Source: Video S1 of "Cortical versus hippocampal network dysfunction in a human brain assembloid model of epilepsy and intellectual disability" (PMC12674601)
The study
The authors grow region-specific organoids from human iPSCs and fuse them into assembloids, cortical plus ganglionic eminence (Cx+GE) or hippocampal plus ganglionic eminence, to ask how SCN8A (sodium channel Nav1.6) variants from patients with developmental and epileptic encephalopathy 13 affect each region.

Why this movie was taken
It is part of the calcium imaging of spontaneous activity. The label reads iCtrl P1, the CRISPR-corrected isogenic control for patient 1 (p.R1872L). The video order and text indicate a Cx+GE assembloid, though the label does not name the region. Neurons express the calcium sensor jGCaMP7f from an AAV with the synapsin promoter (shown in yellow, brighter when calcium rises). Virus was added at days 88–95; two-photon imaging followed 14–16 days later in artificial cerebrospinal fluid. Single panel, field 0.5 × 0.5 mm (about 1 µm per pixel). Acquisition was at 31 Hz; the printed clock runs 0 to 193.612, apparently seconds, about 0.39 s per movie frame.

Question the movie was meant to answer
How does calcium change over time in individual cells, and how is the activity of different cells related in time?

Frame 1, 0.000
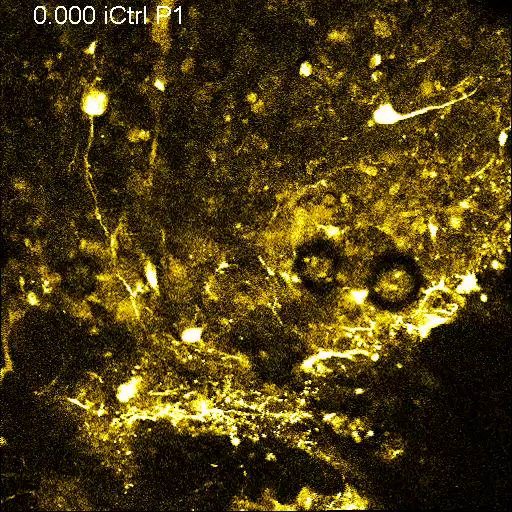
This cortical-ganglionic eminence assembloid, if the inferred region is right, combines excitatory neurons from its cortical part with GABAergic interneurons that, in such fusions, migrate in from the ganglionic eminence part. When a neuron fires, sodium channels including Nav1.6, concentrated at the axon initial segment, drive the spike. Depolarization then opens voltage-gated calcium channels, and calcium binding brightens jGCaMP7f. The sensor lags and outlasts the spikes, so it reports bursts better than single spikes. Excitatory synapses can recruit neighbours, while inhibition normally limits how many fire together. Here the SCN8A variant has been corrected, so the movie probes the baseline timing and coordination against which patient tissue can be judged.

The tissue already holds differentiated neurons: scattered cell bodies are bright, two in the upper part extend long processes, and a dense band of neurites, some beaded, runs beside nearly signal-free areas that are probably cavities or tissue edge. Synapsin drives the sensor in both neuron classes, so brightness cannot identify interneurons. Nor can one frame separate high calcium from strong expression or poor health; the brightest somata may be any of these. Many fainter cells may be quiet, weakly expressing or out of focus. The dark-rimmed round structures remain unidentified. Only changes over time will show which cells are active, and whether together.

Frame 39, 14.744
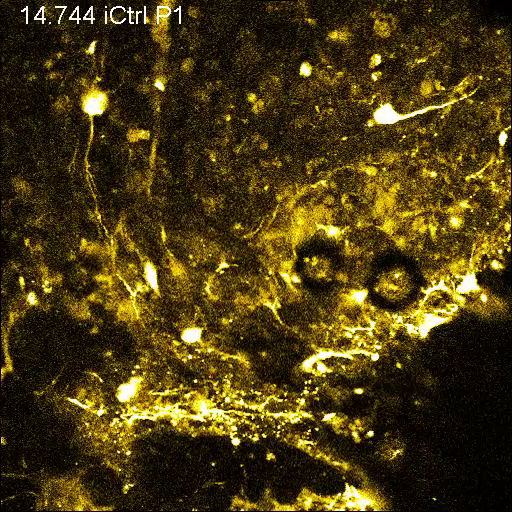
A few neurons already show calcium transients in these first 15 seconds, although most labelled cells stay level and nothing resembles a burst shared across the assembloid. A soma pressed against the left ring-shaped structure brightens at 1.6 s, in a close pair of peaks from about 9 to 11 s and again at 13.2 s, largely clearing between bouts, as calcium entry during spike bursts would. A neurite beside the spindle-shaped soma peaks near 5.4 and 13.6 s, at other moments.

A small elongated cell to the upper right of the right-hand ring stays bright from the start until about 12 s, then dims over roughly 3 s while sharp neighbours hold steady. A prolonged calcium plateau that ends fits this better than refocusing. A diffuse patch above the rings brightens in the last 2 seconds; seeing it decay would support a local calcium rise.

The brightest somata look constant, but display saturation would hide their transients. Haze enters the dark zone beside the triangular cell between about 8 and 11 s, as another stretch of tissue edge also brightens, so a small jerk of the tissue is likely. Fine neurites sharpen more slowly, probably from depth drift.

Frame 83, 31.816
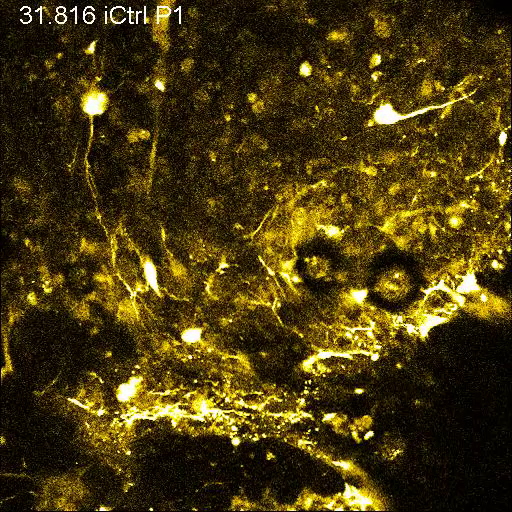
Individual neurons show brief calcium transients while most of their neighbours stay steady. The most striking is a process or elongated cell just above the right-hand ring-shaped structure. About 25 µm of it lights up near 20.5 s and about 47 µm near 29 s, and each rise clears within 2 to 3 s. Reversal along the same structure fits calcium entry during two spike bursts, the second recruiting more of the process; a slow depth shift would not reverse this way. The diffuse patch peaks at about 15 s and has faded by 18 to 19 s, supporting a local calcium rise.

Several other sites fire just before the first of these bursts: a swelling beside the branched neurite at 17.8 s, then the soma against the left ring and a thin neurite next to it at 19.0 s, with a small node at that neurite's upper end following at 19.8 s. The thin neurite fires again at 24.1 and 31.8 s. The peaks between 17.8 and 20.5 s are close but not simultaneous, and one such group could arise by chance, so the activity still looks local and staggered. The brightest somata remain saturated and uninformative.

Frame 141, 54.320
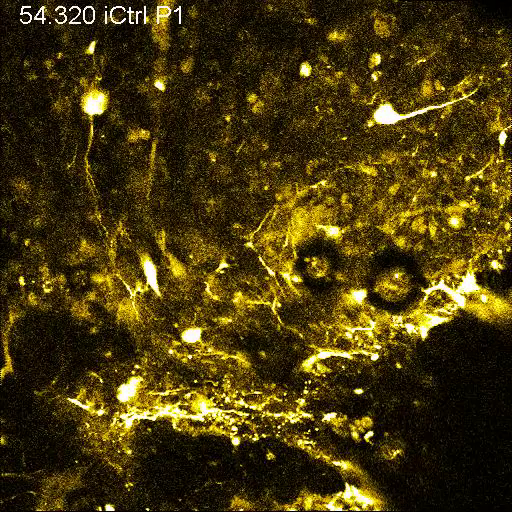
A loose group of neurons becomes active one after another between about 32 and 35 s. The soma against the left ring peaks at 32.6 s, a short process above the bright central soma at 33.4 s, the small elongated cell beyond the right ring at 33.8 s, the swelling beside the branched neurite at 34.5 s and an upper neurite segment near the left ring at 35 s. The elongated cell repeats its earlier shape and clears by about 39 s, which supports a calcium signal there. The peaks are spread over more than 2 s and most labelled cells do not join, so this is not a network-wide burst; a weak shared drive or coincidence are both possible.

Afterwards the sites separate. The left-ring soma fires again at 43.5 and 50.1 s. The left part of the swelling stays raised from about 38 to 45 s, a slower calcium rise than its earlier spike-like peak. The thin neurite beside the left ring fires at 45.8 and 53.9 s, the second time with its node joining at about 54 s. These repeated rises of about 2 s probably report spike bursts with calcium clearance between them. The neighbouring bright somata stay steady.

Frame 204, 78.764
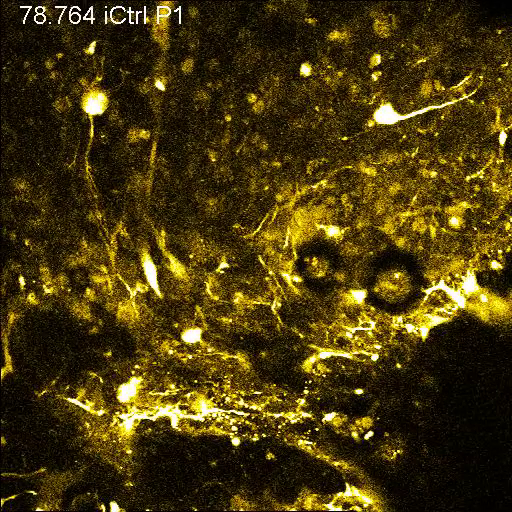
The set of active neurons changes. The soma against the left ring fires strongly at 60.5 s and then stays dim, while a small cell above and to the right of the right-hand ring, quiet until now, fires for the first time at 74.1 s. Other small cells on that side light up at about 61 and 75.5 s. The switch may reflect changing drive, although slow depth drift could also carry a cell in or out of focus.

The swelling beside the branched neurite stays raised from about 53 to 65 s, with a sharp peak near 62.7 s, is dim until about 74 s and rises weakly by 78 s. The thin neurite beside the left ring is much more regular: it fires at 60.9, 66.7, 71.0 and 78.8 s, each time for about 1.5 s, probably brief spike bursts paced by the cell itself or by a steady input. Its node peaks at 54.7 s and does not rejoin, so the signal does not always spread along the whole neurite.

The short process above the central soma fires again at 76.0 s, within 2 s of the cells beyond the right ring; this grouping is loose and leaves most cells out. A process above the paired elongated cells becomes more continuous, probably through depth drift.

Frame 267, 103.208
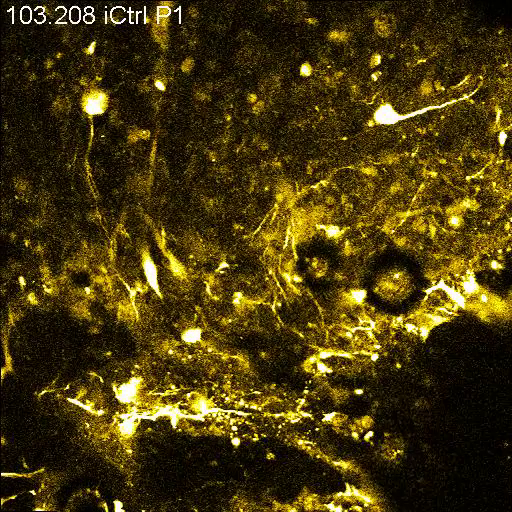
Neurons beyond the right-hand ring now dominate the local activity. The small elongated cell holds a calcium plateau from about 81 to 91 s and is back at baseline by 95 s. A neighbouring process across its upper end fires once within that plateau, for about 1.6 s at 86.9 s. Prolonged firing in one and a single burst in the other could share an input, a synaptic link or a neuron; one overlap cannot decide. The small cell farther up fires at 90.0 and 100.9 s.

The swelling beside the branched neurite peaks at 89.6 and 99.7 s, the short process above the central soma at 98.9 s, and the thin neurite beside the left ring keeps its short bursts at 85.7, 92.3 and 96.2 s. These sites come near one another at times but keep different intervals, and no network-wide burst appears.

A fine neurite below the left ring appears around 91 s and is still visible at 103 s, and fibres above that ring sharpen, which fits depth drift, although sustained calcium remains possible. In the left tissue, a faint dark-rimmed sphere about 30 µm across at the start has contracted to a small dark spot, as expected if the imaging plane is sliding off a round structure.

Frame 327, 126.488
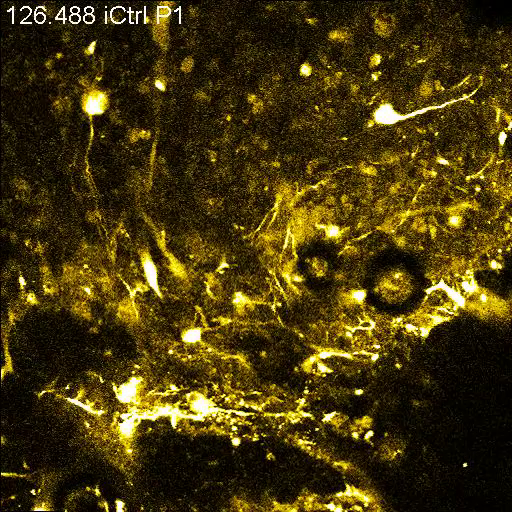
Several sites beyond the right-hand ring are active within a few seconds of each other. The same elongated cell holds calcium high from about 106 to 118 s, dips slightly near 112.5 s and rises again at 114 s; the process crossing its upper end fires at 113.7 s, on that second rise, and again at 121.1 s as the elongated cell finishes dimming. The crossing process has now fired within two plateaus of its neighbour, which strengthens the case for a shared input or a link, but it was silent during the plateau near 33 s, so they are not tightly locked.

The diffuse patch that brightened near 15 s brightens again in the same place from about 110 to 116 s, so it is a recurrent source, probably neuropil or an out-of-focus soma. The small cell farther up speeds up, firing at 112.5, 118.0, 121.8 and 126.1 s. The swelling beside the branched neurite rises at 111 s and stays high, a sustained calcium rise or frequent bursts that do not clear. The short process above the central soma peaks at 114.5 s. Most labelled cells do not take part.

A fine neurite between the rings persists once it appears by about 115 s, while the dark spot in the left tissue and the neurite below the left ring vanish, as continuing depth movement would cause.

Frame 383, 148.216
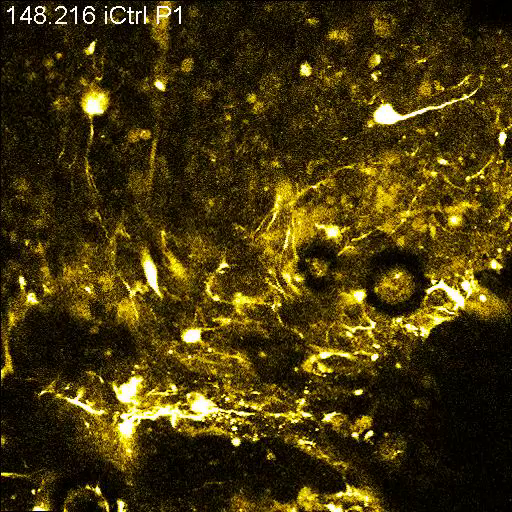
The small cell well above the right-hand ring keeps firing, with bursts at 131.5, 138.9 and 147.8 s that each last about 2 s and clear before the next. Its gaps have lengthened from about 4 s to 7 to 9 s, so its drive or excitability probably eases, while the elongated cell and the process crossing it are now silent.

The diffuse patch below and to the left of this cell brightens for a third time at about 148 s. The cell fires often enough that an overlap is expected by chance, and the patch's first rise near 15 s came when the cell was quiet, so the overlap is weak evidence for coupling.

Beside the left ring, the thin neurite continues its short bursts at about 133 and 141 s, with the node joining at 140.1 s. The short process above the central soma fires at 141.2 s, and the swelling stays raised. The near-coincidence at 140 to 141 s again involves few sites, and no network-wide burst appears.

A curved process below the branched neurite becomes more continuous from about 137 s, and the bright process below the rings opens into a loop; these slow changes fit depth drift better than firing.

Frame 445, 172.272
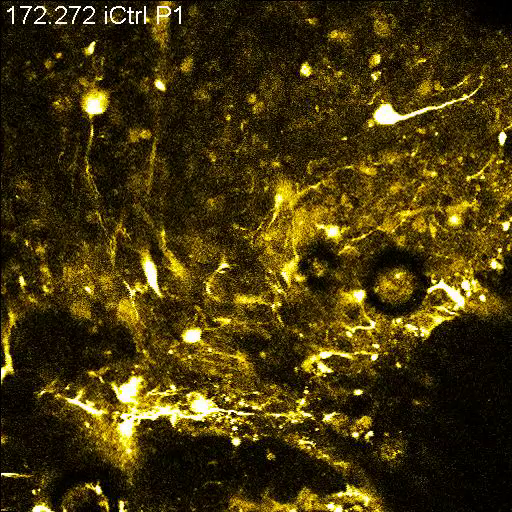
Local calcium bursts continue with little overlap. The diffuse patch peaks near 149 s and has largely cleared by 155 s, as a local calcium rise should. The small cell above it fires again, without the patch, at 157.1 and 166.5 s, which weakens any case for coupling. The thin neurite beside the left ring fires at 149.0, 158.7 and 168.8 s. A process along the left cavity brightens from about 161 to 170 s and then dims, a slower rise than these bursts.

A small cell or swelling at the tissue's right margin brightens over about 3 s near 159 s and then holds a flat level through 172 s. Such a step without decay could be sustained calcium or a cell moving into focus.

The fine parallel neurites beside the left-hand ring fade from about 168 s and are nearly gone by 172 s as the ring's centre dims, which fits a depth shift better than synchronized clearance. A weak rise in the soma beside them at 172 s may be a small calcium event. The node above them brightens steadily across the whole interval, and the loop below the rings fills in by about 161 s; both look like slow movement. The brightest somata stay steady, with no network-wide burst.

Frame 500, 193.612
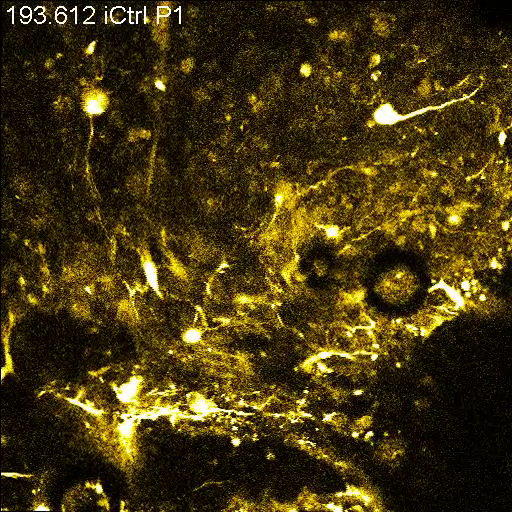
Around the centre of the tissue a small group of neurites becomes active together. At 184.7 s the short process above the central soma, a horizontal patch beside it and the lower part of the curved process all peak in the same half second, while the swelling at the patch's end is rising. The node beside the left ring follows at 186.2 s and the thin neurite at 187.0 s. Joint calcium rises in neighbouring processes could mean one branching neuron, shared input or a local synaptic chain; one occurrence cannot decide, and the distant small cell above the right ring keeps its own schedule, at 180.4, 186.2 and 189.7 s.

The process above the soma also fires alone at 174.2 s and is active again from about 192 s to the end, so its repeated bursts do not require the group. The patch rises above its faint baseline only once.

The small cell at the right margin stays at a steady level to the end, without decay, so it gives no evidence of a transient. The bright spot beside the right-hand ring dims and becomes diffuse between about 172 and 186 s, probably through refocusing. This corrected tissue ends as it began, with many brief local events and no network-wide burst; inhibition, weak connectivity or immaturity could each explain that.

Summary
This corrected assembloid contains neurons whose spikes, driven by sodium channels including Nav1.6, open calcium channels and brighten jGCaMP7f; clearance then dims the sensor. At least twenty small cells and neurites show transients, mostly about 2 s long. Their patterns differ. A thin neurite beside the left ring fires throughout, every 4 to 14 s. A soma beside it fires repeatedly until 60.5 s, then almost stops. A small cell beyond the right ring first fires clearly at 74 s and then fires fifteen times by 190 s. An elongated cell shows long plateaus, from the start to 12 s, at 33 to 37, 81 to 91 and 106 to 118 s. A diffuse patch brightens near 15, 111 and 149 s, and a process above the central soma fires from 33 s to the end. The brightest somata look steady, but they are saturated on the display. Slow depth drift explains many lasting appearances and losses.

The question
The movie answers it for single cells: calcium rises and falls within seconds, repeatedly, with a rhythm particular to each site. As to timing between cells, there is no network-wide burst. Loose groups occur near 18 to 21, 32 to 35, 74 to 76 and 111 to 115 s, but across 14 well-separated sites they are no larger than independent timing would readily give; weak clustering is not excluded. The best local candidates are a crossing process that fired within two of its elongated neighbour's plateaus (86.9 and 113.7 s), and central processes peaking together at 184.7 s. For comparison, a patient 1 Cx+GE field labelled synchronized brightens broadly about every 18 s, its whole-field signal varying by about 4% against 0.4% here, while a second patient field labelled unsynchronized varies by 0.9%. One field per condition cannot show an effect of the variant. Inhibition, weak connectivity or immaturity could explain the lack of bursts here. A later protocol for these assembloids perfuses kainic acid during imaging [PMC13054417]; whether that applies here is unknown. Blocking GABA-A receptors while recording would test inhibition.

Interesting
First, an upper neuron near the tissue edge has one thick process that forks near its tip, resembling a migrating interneuron. It stays put for 193 s, but human interneurons in fused organoids move in steps separated by pauses, filmed over days [PMC8634123]. Confidence is low; a DLX reporter and hours-long imaging would test this.

Second, the dark-rimmed spheres change in opposite directions: the right ring's dark rim widens from about 46 to 52 µm, the left one's shrinks from about 37 to 24 µm, one in the left tissue contracts and vanishes by about 116 s, and another grows at the lower-left margin. A plane sliding through round structures at different depths explains all four. Confidence in drift is good, in their identity low. Z-stacks, then staining for rosette-lumen and apoptotic markers, could identify them.

Third, the triangular cell at the right tissue margin is compact at 50 s, loses its corners between about 70 and 100 s and is largely round spots by 128 s, while a small round body beside it stays sharp. Blebbing of a stressed cell is possible, but refocusing is at least as likely. Volumetric imaging with a calcium-independent fluorophore and a cell-death dye would separate them.

